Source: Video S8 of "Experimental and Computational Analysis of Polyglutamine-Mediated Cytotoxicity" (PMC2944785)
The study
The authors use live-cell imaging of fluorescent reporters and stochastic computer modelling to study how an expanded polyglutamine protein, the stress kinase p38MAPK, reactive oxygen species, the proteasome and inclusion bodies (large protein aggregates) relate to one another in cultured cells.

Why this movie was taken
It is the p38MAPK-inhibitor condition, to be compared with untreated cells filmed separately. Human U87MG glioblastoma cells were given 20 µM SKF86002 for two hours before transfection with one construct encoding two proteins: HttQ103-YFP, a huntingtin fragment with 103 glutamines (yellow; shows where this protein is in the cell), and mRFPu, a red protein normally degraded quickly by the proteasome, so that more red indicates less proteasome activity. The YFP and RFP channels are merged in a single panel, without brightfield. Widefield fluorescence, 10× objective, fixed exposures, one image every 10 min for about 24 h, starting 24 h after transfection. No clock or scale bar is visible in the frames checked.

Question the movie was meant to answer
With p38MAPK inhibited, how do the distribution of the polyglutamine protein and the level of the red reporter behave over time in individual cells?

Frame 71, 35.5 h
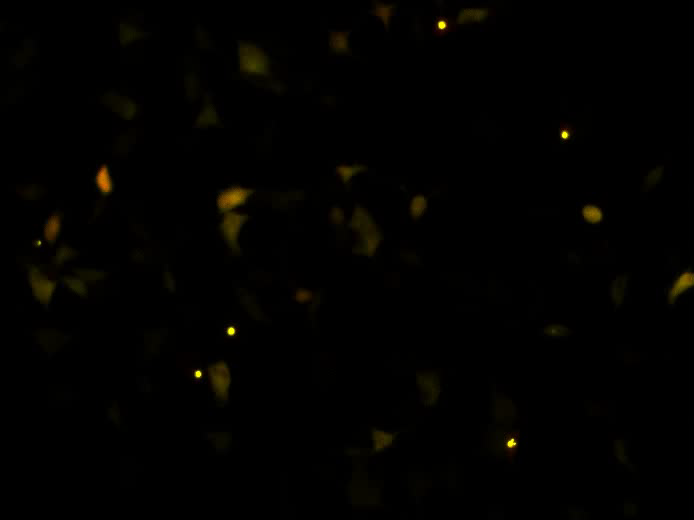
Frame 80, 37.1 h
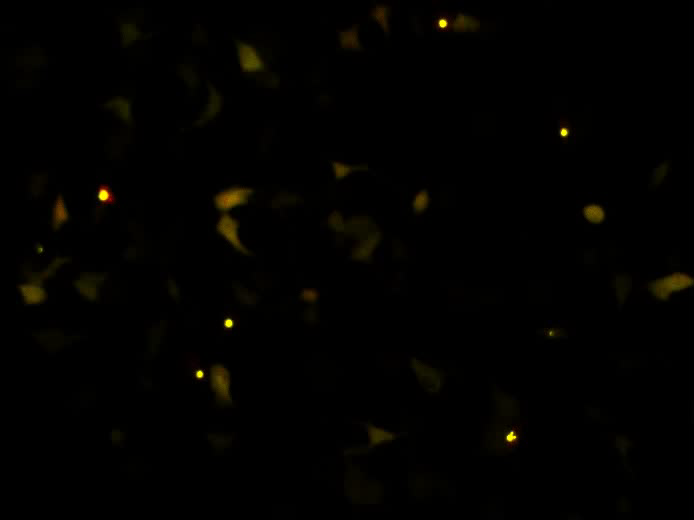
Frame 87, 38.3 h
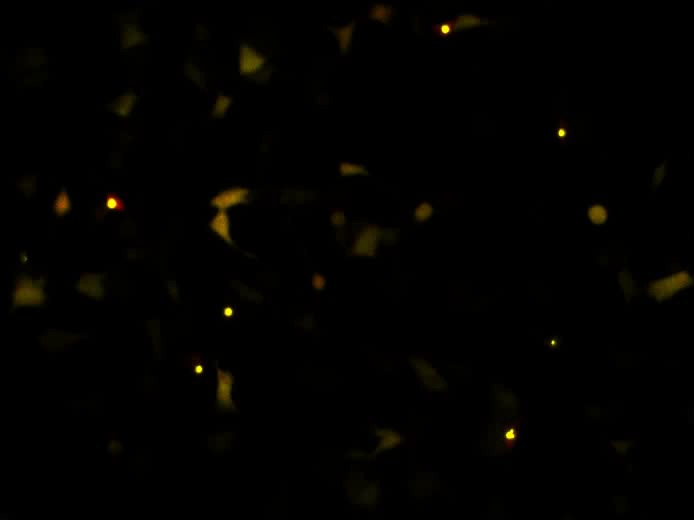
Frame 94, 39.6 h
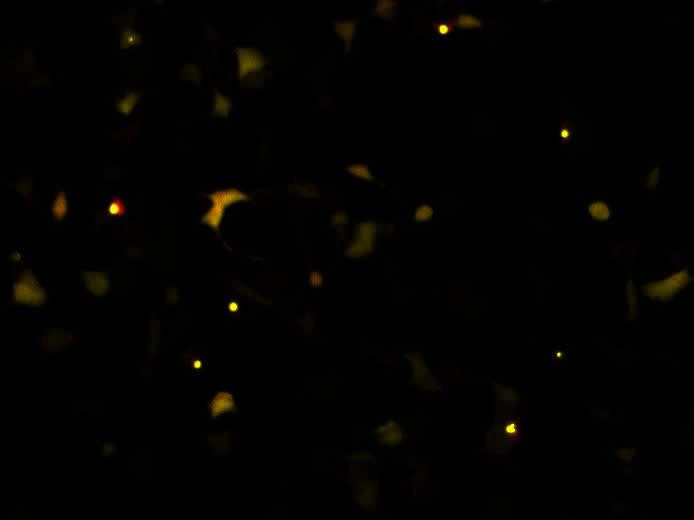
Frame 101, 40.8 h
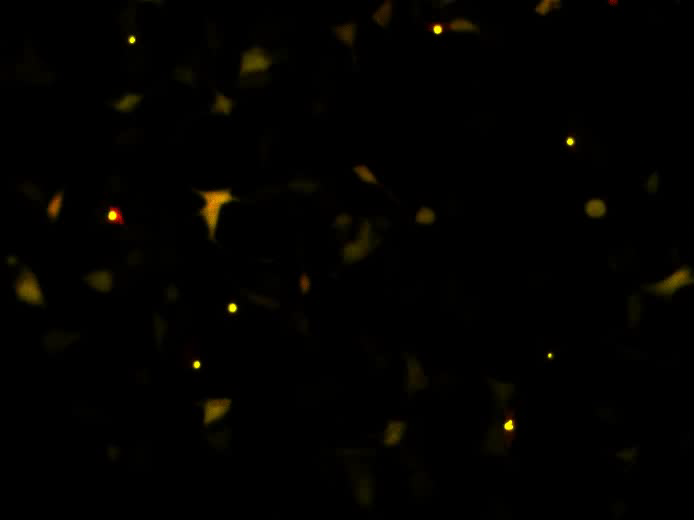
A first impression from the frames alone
A dim neighbour becomes as reporter-rich as its partner during long contact, then appears to be the one that aggregates. Seen: at 29.4-36.2 h the two touching cells differ clearly. One is bright and mRFPu-rich; the other is dim with mostly YFP. From about 37.6 h the dim cell brightens and gains mRFPu, and by 39.0 h the two look nearly matched. At 45.0-45.1 h the cell in the former dim neighbour's position collapses its HttQ103-YFP, while the partner stays diffuse to 48 h. The earlier notes treat the pair as alike and miss this convergence. Inference: proteasome clearance may have declined independently in the second cell, expression may simply have caught up, or stress or material may have passed between them through contact or a fine bridge. The sharp one-cell drain at 45.1 h argues against wide-open cytoplasm at that time. Identity could have been swapped while the outlines merged at 39-41 h.

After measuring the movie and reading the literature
Dim cell catches up with touching neighbour, aggregates
In one touching pair of cells making a disease protein, the dimmer cell brightens and reddens until it matches and then passes its neighbour, and it alone then packs the protein into a clump; the cause is untested, but nothing measured requires material to have passed between them.

What cannot be tested comes first: the movie has no tracer, membrane marker or separate red channel, so the cause of what follows is inferred, and it rests on one pair.

Two cells meet early in this p38MAPK-inhibitor movie. One is bright and rich in the red proteasome reporter; the other is dim and mostly yellow. Measurement confirms the first reader. They differ clearly at frame 71 (integrated red/green 1.38 against 1.21), match by frames 83-87 (1.39 against 1.38), and then the formerly dim cell overtakes (224/133 against 183/118 at frame 115). At frames 124-126 that cell drains its polyglutamine protein into one focus, leaving red cytoplasm; its partner stays diffuse. The brightfield twin S7 shows an edge or gap between them before the match. Outlines blur at about frames 93-105, so a swap is unlikely but possible; the match precedes that stretch.

Did material pass? Most evidence points away from it. The dim cell's core stayed flat during broad overlap and rose once the junction signal had fallen below either cell. It overshot its partner, which mixing cannot do, although thickness confounds widefield intensity. After collapse, green near 20 sat beside green above 107 for 2.5 h. In untreated S2, a dim cell beside a bright orange one brightened threefold without taking its colour. None of three other unequal touching pairs converged in both brightness and colour.

Several measurements go the other way. Of 14 brightness-matched cells in this movie, only one, parted from its neighbour, showed as large a combined rise (+0.37 in ratio, 1.83-fold core), and it had touched that neighbour earlier; in S2 none of 11 did. The bright partner stopped growing exactly while the dim cell climbed. The junction signal never reached zero. After collapse the upper region's ratio rose, probably from overlap.

I therefore favour independent accumulation in the second cell, at about 70%, with exchange at about 10% and a contact-borne stress signal at about 8%. The reader's 'independent decline or catch-up' is supported as the likelier option, not proven; R/G cannot separate slower degradation from more expression, and contraction contributes.

The source paper already plots reporter rise before inclusion in single cells. It says inhibitor-treated cells lack a rapid rise, so this cell is an exception, compatible with the minority that form inclusions. I found no mention of touching pairs. Transfer of mutant huntingtin is described elsewhere; this movie adds no evidence for it. The observation is real and ordinary in kind.

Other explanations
1. Exchange of soluble protein through a bridge (about 10%). For: equal ratios (1.38, 1.39) as the brighter cell plateaus; a thin link at f70-85 is not excluded. Against: overshoot, rise starting when the junction was thinnest, gap in S7, gradient held after collapse. The upper cell's above-neck R/G rises 1.46 to about 1.9 after collapse; overlap with the lower cell's red is the likely reason, but a little red transfer cannot be excluded.
2. Contact-borne stress signal slowing the neighbour's clearance (about 8%). Needs no mass flow and allows overshoot. Untestable here. Against: 0 of 3 other unequal touching pairs converged in colour; one contact-free cell gained more.
3. Shared local environment or linked timing (about 8%). They come from separate positions, so recent sisterhood is not shown.
4. Identity swap at f93-105 (about 4%). It would change who aggregated, not the convergence, which is complete by f87.
5. Contraction or focus alone. Rejected as sole cause: integrated green and R/G both rise.

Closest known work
PMC2944785 (opened), nearest: the same movie's paper reports mRFPu rise before inclusion formation in single cells. Left as new: only that one cell doing so was touching, and came to match, a brighter partner.
PMC6025013 (opened, passages): review of secretion and intercellular transfer of mutant huntingtin, including by tunnelling nanotubes. Same: the proposed transfer. Differs: largely neuronal systems with direct evidence of transfer; here no tracer.
PMC10598779 (not opened, abstract): nanotubes between glioblastoma cells; plausibility only.
PMC2662425 (not opened, title and abstract opening): GFPu does not accumulate in R6/2 neurons; a caution on such reporters.

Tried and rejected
Watershed splitting at frames 93-105 gave jumping values and was not used. My earlier statement that integrated green was steady in the overlap (1.04-1.05) held for two windows only; over all windows it is 0.85-1.37, so I now rely on core values. Large integrated folds (for example 9.01) came from cells entering at the edge or rising over threshold and were removed by matching and edge exclusion. A fixed above-neck mask after collapse was contaminated by the lower cell's red. The touching-pair detector finds the known pair (f66-93: green 115/56 to 113/117), so it works, but it caught few others and does not prove membrane contact. Searches found no report of touching cells converging in such a reporter; they cover titles and abstracts of open papers only.

